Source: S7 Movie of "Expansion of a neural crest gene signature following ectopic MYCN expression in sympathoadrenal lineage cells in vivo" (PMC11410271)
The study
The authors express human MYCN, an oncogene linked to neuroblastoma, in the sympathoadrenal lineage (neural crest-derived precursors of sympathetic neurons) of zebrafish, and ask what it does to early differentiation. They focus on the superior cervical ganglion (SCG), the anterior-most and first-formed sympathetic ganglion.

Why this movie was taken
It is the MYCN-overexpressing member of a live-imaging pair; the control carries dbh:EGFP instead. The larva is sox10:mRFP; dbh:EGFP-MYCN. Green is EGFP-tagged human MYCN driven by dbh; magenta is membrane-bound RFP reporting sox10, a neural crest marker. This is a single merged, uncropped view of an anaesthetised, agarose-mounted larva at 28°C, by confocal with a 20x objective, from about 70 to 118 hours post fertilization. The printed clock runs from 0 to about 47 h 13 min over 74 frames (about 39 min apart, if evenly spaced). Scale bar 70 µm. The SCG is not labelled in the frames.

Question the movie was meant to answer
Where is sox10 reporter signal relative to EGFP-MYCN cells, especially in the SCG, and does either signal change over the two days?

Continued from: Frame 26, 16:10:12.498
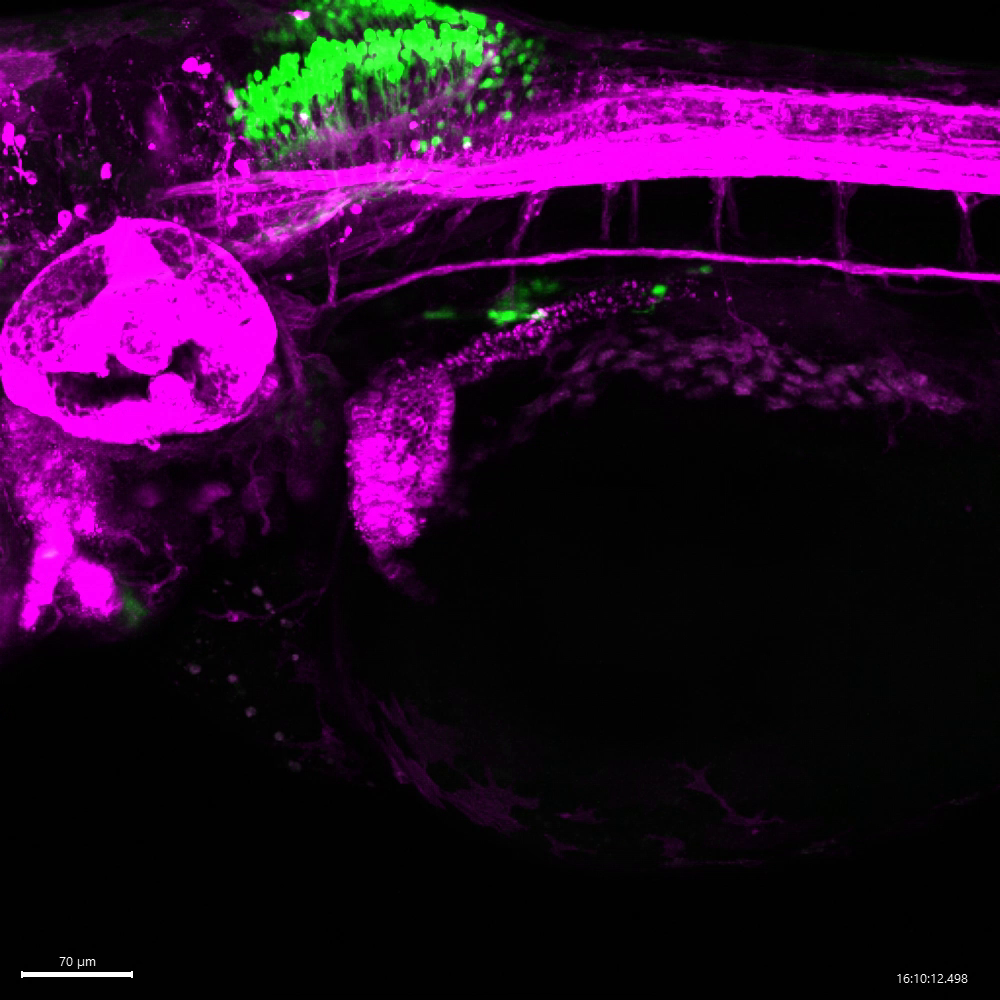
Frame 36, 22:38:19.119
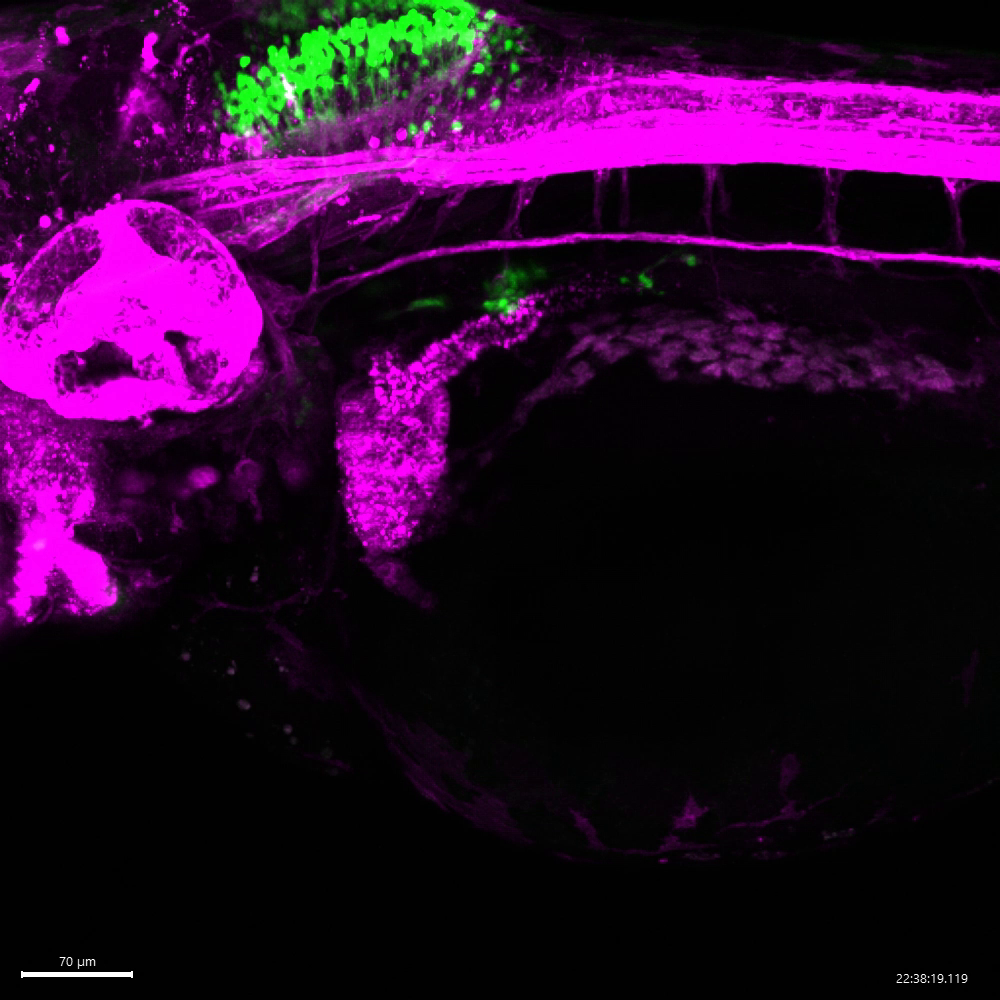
The probable SCG loses label: its EGFP-MYCN falls by roughly a quarter, and its weak sox10 reporter also declines, to about half the excess present at the start with the ganglion seen in isolation. The spinal nerves hold their RFP over these hours, so general dimming does not fully explain it; reporter turnover after sox10 shutdown is a simple reading, with local depth as an alternative. The lower strand shortens into a compact cluster, and a pale overlap persists wherever it touches the tubule. The front patch persists and looks clearer, which argues against loss of those cells.

The trunk EGFP-positive cell becomes an irregular pair of bright spots with a thin process reaching toward the dimmer patch behind. This fits neurite extension, though division or fragmentation remains possible.

In the ear, the floor bulge meets the tissue above within the first few hours and becomes a pillar dividing the ventral reporter-poor gap, probably by fusion of canal projections, although projection overlap could mimic contact.

The tubule puncta coarsen toward the fin while its rear fades, and the fin's honeycomb becomes granular. RFP may be collecting in larger endosomes or lysosomes, rather than reporting new expression. Near the hindbrain, a motile sox10-lineage cell briefly branches, then elongates.

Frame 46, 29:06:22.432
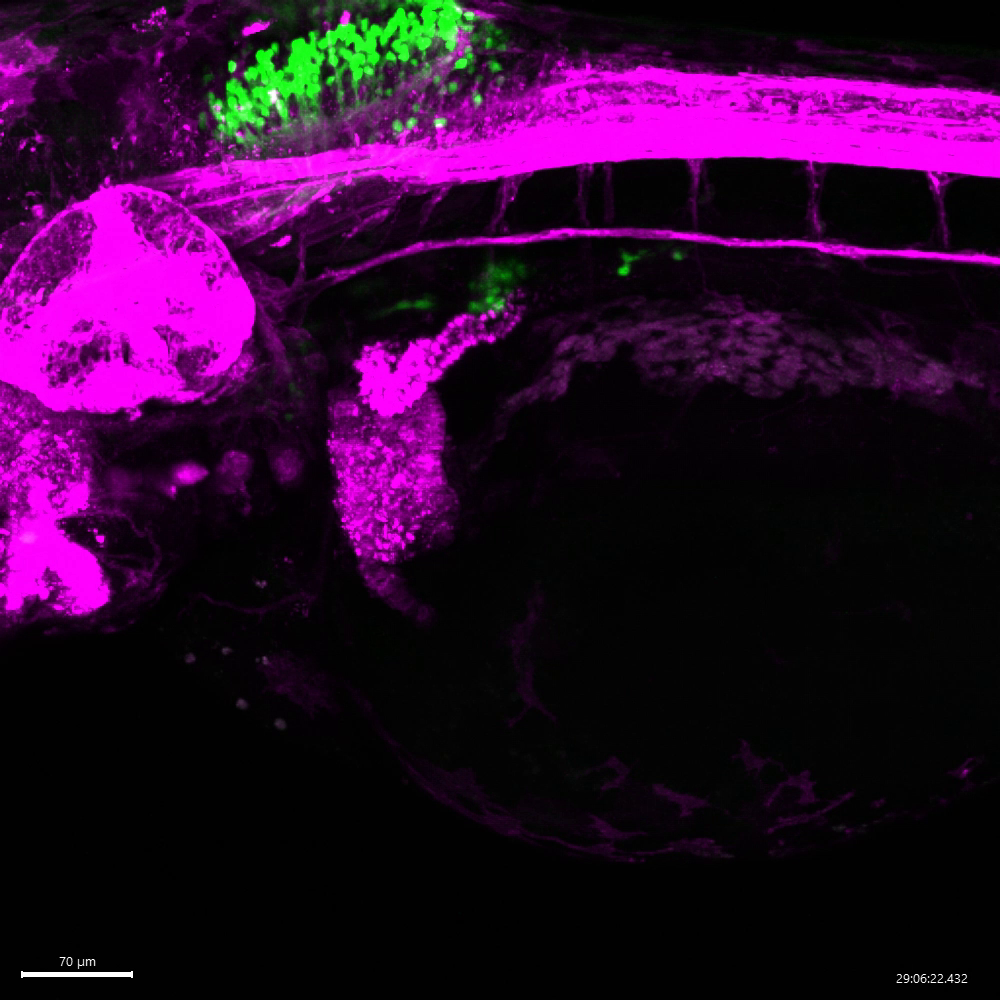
The probable SCG keeps losing sox10 reporter and EGFP-MYCN: the RFP excess seen with the ganglion isolated is now only about a quarter of its starting value, and EGFP falls by about another fifth, while the spinal nerves hold their signal. This fits cells shedding a leftover progenitor label rather than returning to that state. The pale overlap where its lower end touches the tubule shrinks. Its compact cluster rejoins the dorsal group into one upright mass, while the front patch persists as a thinner, dimmer strand; cell rearrangement, tilt or weaker EGFP could explain this. The control ganglion also forms an upright mass with a front group.

Farther back, the brighter trunk cell pulls roughly 5–10 µm dorsally beyond drift while its dimmer companion stays put. The thin link between them comes and goes, supporting a dynamic neurite and giving no sign of further division.

The tubule's coarse puncta merge into a nearly continuous bright tube that bends sharply behind the ear, over the fin base. Zebrafish proximal pronephric tubules convolute through headward collective epithelial migration (PMC3399848), so this strengthens that identity. The rear fading may partly reflect that movement.

In the ear, sox10-positive tissue rapidly covers the ventral gaps, then changes little, consistent with canal remodelling or altered optical depth. On the yolk, a long branched cell appears, probably a migrating pigment cell.

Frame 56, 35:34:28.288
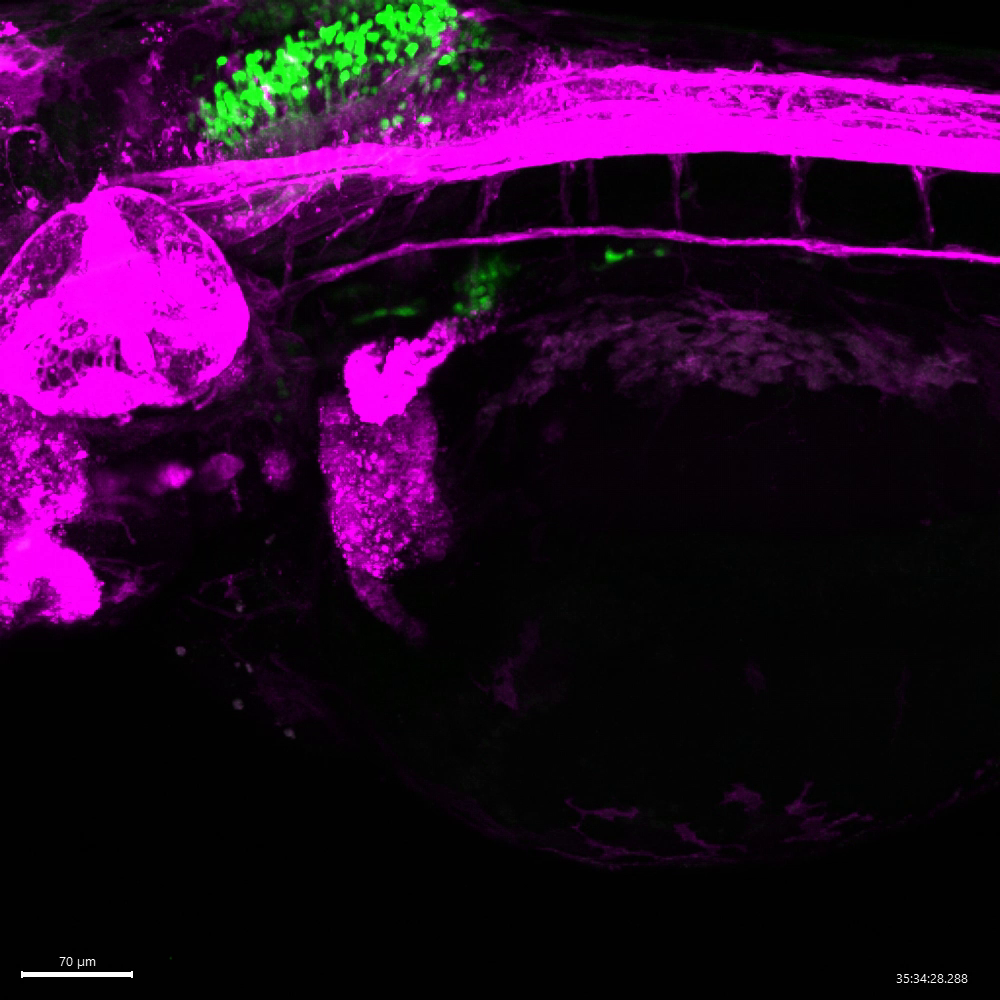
The probable SCG settles into a steadier arrangement. Its main EGFP-MYCN mass keeps its upright form and area, with no obvious expansion, and resolves into several rounded bodies; only a trace of sox10 reporter remains over it. The front patch persists as a clearer, slightly longer spindle with a dim EGFP patch dorsally, so those cells remain; an extending neurite, changed focus or brighter EGFP could explain the spindle.

The brighter trunk cell briefly shows two stacked lobes, merges them and flattens along the body axis, and its thin link to its companion becomes visible again. The lobes' merger speaks for continued remodelling rather than division.

The tubule's bright stretch shortens under the SCG and packs into a compact bend at the fin base, with a dim tail behind. This fits the collective headward migration that convolutes the zebrafish pronephros, although RFP redistribution could contribute. As the tubule withdraws, the pale overlap at the ganglion's lower end almost vanishes, further evidence that it was superposition.

On the yolk, the long branched cell shortens into a compact, star-shaped body, as an exploring pigment cell would. In the ear, the ventral pillar looks better defined.

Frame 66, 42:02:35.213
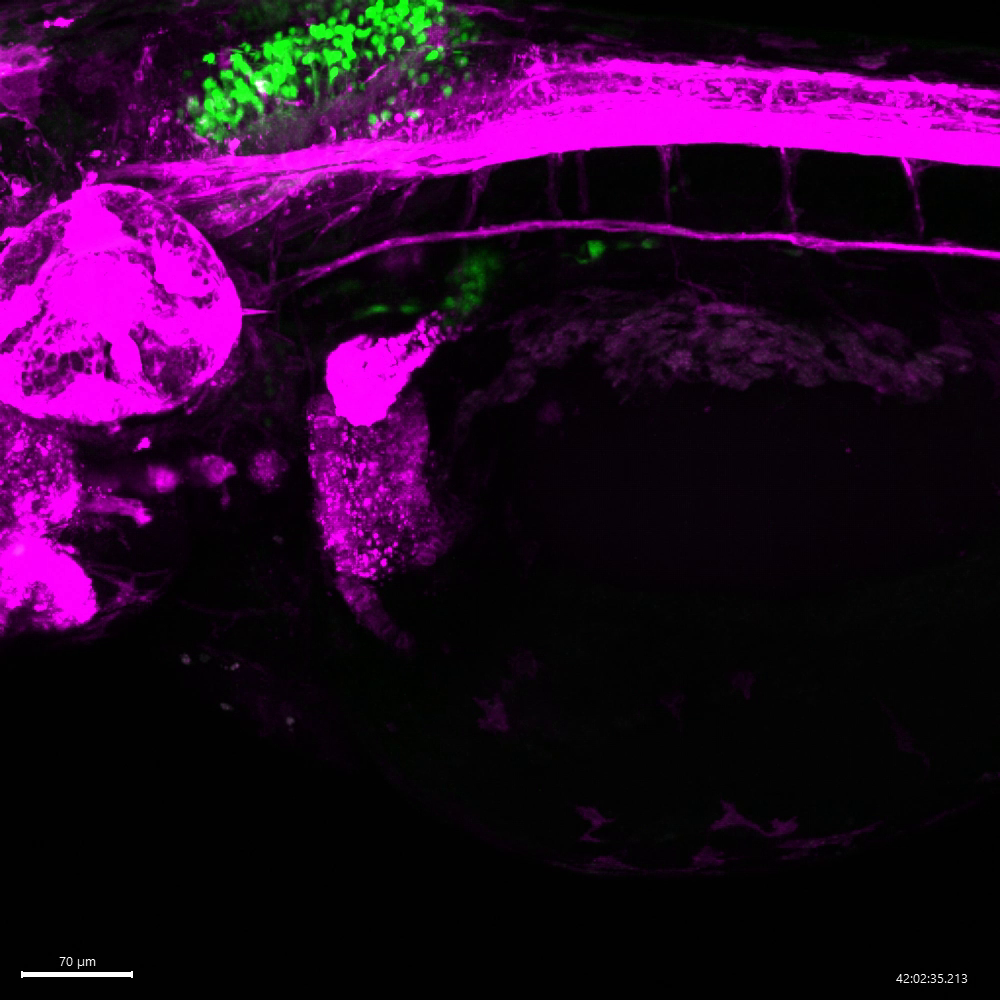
The probable SCG ends another six hours with EGFP-MYCN, dimmer than before, and with sox10 reporter close to background. The spinal nerves now also dim, so part of this loss may come from depth or bleaching. Its main mass stays upright without obvious expansion, and the front spindle resolves into two short parts joined faintly if at all, perhaps separate cells, or one cell whose process has thinned or left focus.

The brighter trunk cell rounds up but keeps its distance from its companion; both shift headward together, so this is tissue movement more than migration. A beaded strand still reaches toward the companion, consistent with neurite remodelling rather than division.

Beneath the pigment-cell sheet, a dim, smooth-edged rounded body enlarges, its lower margin pushing about 45 µm down against the yolk. It is possibly the growing swim bladder, though gut or liver is not excluded.

Beneath the ear, a compact sox10 reporter-positive cell leaves the bright pharyngeal tissue and travels roughly 35 µm tailward, mostly in the second half, alternately stretching and rounding. It is probably a motile crest derivative, though a macrophage carrying engulfed RFP is possible.

The tubule's bend fills into a denser bulb while its bright arm shortens, supporting continued coiling. A reporter-poor gap widens around the ear's dorsal posterior bar, fitting canal remodelling; the sharp spike behind the ear appears only at the end and is probably a scan fault.

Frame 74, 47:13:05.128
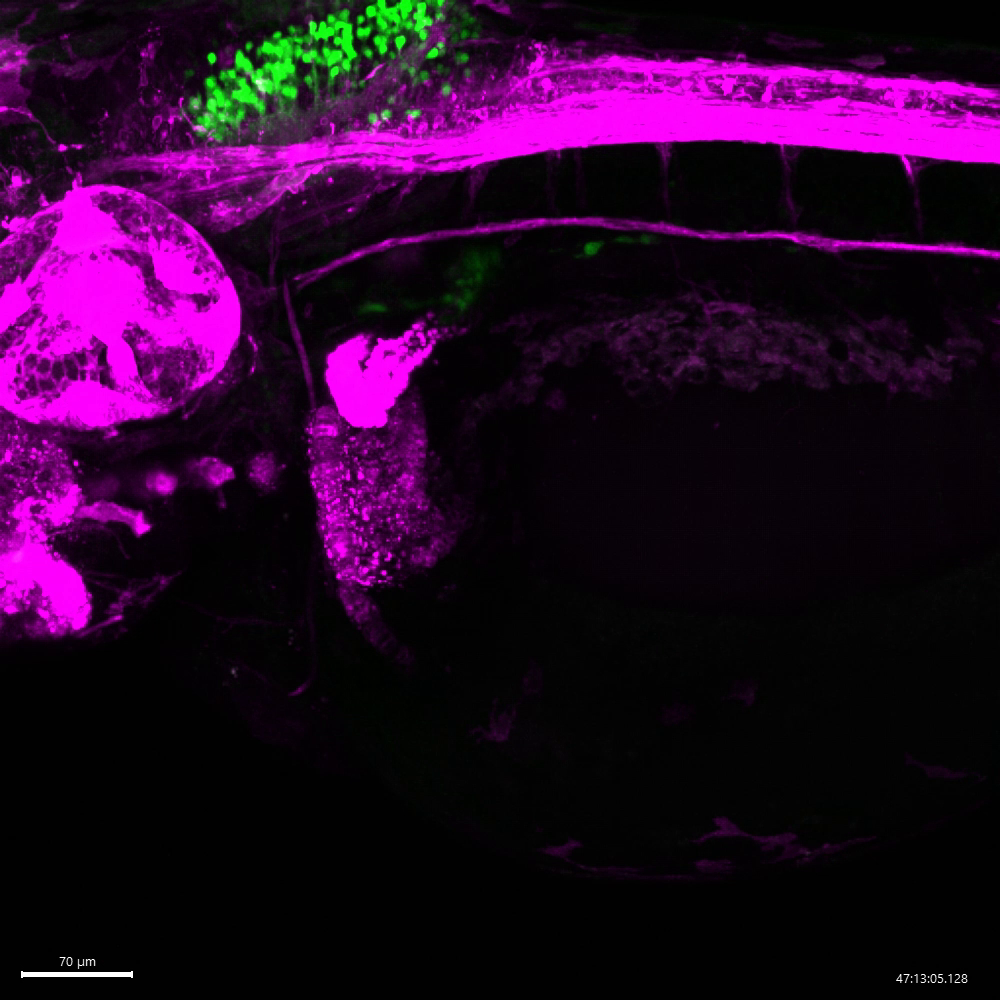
The probable SCG reaches the end of the movie with faint EGFP-MYCN and sox10 reporter at background, so these two days show weak progenitor reporter running down, with no return. Attributing its timing to MYCN would need more larvae. EGFP drops by about a further third in these five hours and the front parts become less distinct. The spinal nerves fade too, but by less, so altered depth or bleaching may explain part of the loss and lower EGFP-MYCN the rest. The brighter trunk cell flattens again, its link to its companion persisting.

The compact cell beneath the ear reverses, going about 30–35 µm headward within two hours to rejoin the pharyngeal tissue, where it is lost. This suits a patrolling macrophage better than directed crest migration, without proving identity.

The dim rounded body above the yolk keeps its shape and enlarges only slightly. A long, smooth RFP-positive strand emerges over about three hours from behind the ear along the fin's front edge. It may be the cleithrum's margin or a glia-lined nerve, revealed by focus or reporter. Gaps resolve within the tubule bulb, consistent with apposed coils. The spike behind the ear comes and goes, confirming a fault.

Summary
Sox10-expressing neural crest makes glia, pigment cells and sympathoadrenal precursors; the last normally reduce sox10 as they switch on dbh, which here also drives EGFP-MYCN. At about 70 hpf, the probable SCG is already a small EGFP-MYCN-positive strand below the lateral line nerve, with weak RFP along it. Its EGFP brightens to about 13.5 h, then falls steadily from about 16 h. Its cells rearrange between about 7 and 15.5 h, form an upright mass with a front patch by 29 h, and largely keep that form to 47 h. The control ganglion condenses similarly. I saw no obvious expansion, but cells could not be counted. One trunk EGFP-positive cell is joined by a dimmer companion from about 9 h, and their processes keep remodelling.

Around them, organs mature. The otic vesicle forms a probable canal pillar between about 16 and 23 h, and the fin lengthens. The probable pronephric tubule gathers bright puncta from about 3 h, then bends and compacts headward. A rounded body, possibly the swim bladder, enlarges above the yolk, mostly between about 34 and 42 h. Probable oligodendrocyte precursors and pigment cells stay motile. The strongest EGFP-MYCN remains in the hindbrain, outside the sympathoadrenal lineage.

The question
Largely answered. Sox10 reporter is strongest in the ear, spinal cord, nerves and fin, but weak RFP also overlaps EGFP-MYCN across most of the SCG, at about twice the surrounding level for the first 16 h. It runs down to about half its starting excess by 23 h, a quarter by 29 h and near background by 42 h, with no return. Nerves keep their RFP until about 30 h, so the early decline is not simply dimming; the later decline partly may be. The isolated-ganglion movies confirm the overlap and its fall, and show some tailward cells with EGFP but little RFP. The stronger pale spot between 15:31 and about 30 h is superposition with the tubule, since that tip is RFP-poor when isolated.

In the matching control, overlap is patchier and gone by about 36 h, whereas traces remain here beyond 44 h. That hints at longer reporter retention with MYCN, but it is one larva each, thresholds may differ, and stable membrane RFP or glial wrapping could contribute. SCG EGFP falls to roughly a fifth of its peak by 47:13, more than the nerves fade; control EGFP also falls late. SCG identity in this view rests on position and on the match to the isolated movies.

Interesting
1. Puncta brighten in the probable pronephric tubule, then merge as it coils. The control shows similar puncta above its fin, so MYCN is not needed. Its cells may reabsorb RFP shed by other tissues, or be autofluorescent. I am fairly confident of the tubule, less so of the source. A kidney marker, RFP-negative siblings, lysosome dye and blocking megalin-dependent uptake would test this.

2. Hindbrain EGFP-MYCN cells form dense rows with ventral processes at 0 h, but separate round spots with fewer visible processes by 29–47 h. Falling expression, cell loss or more nuclear MYCN could explain this. The sparser pattern is clear, the cause uncertain, since drift takes part of the group out of view. Nuclear and cell-death markers, compared with dbh:EGFP controls, would separate these.

3. A dim EGFP-positive companion is distinct beside the trunk cell by about 9 h, hours before the brighter body moves headward; about 30 µm separates them at 29 and 47 h, with an intermittent link. The bright cell's RFP overlap faded earlier, over the first 7 h, while it stayed beside its nerve. They may be daughters or neurons joined by a neurite; confidence is low. Photoconversion and five-minute imaging with a nuclear marker could tell.

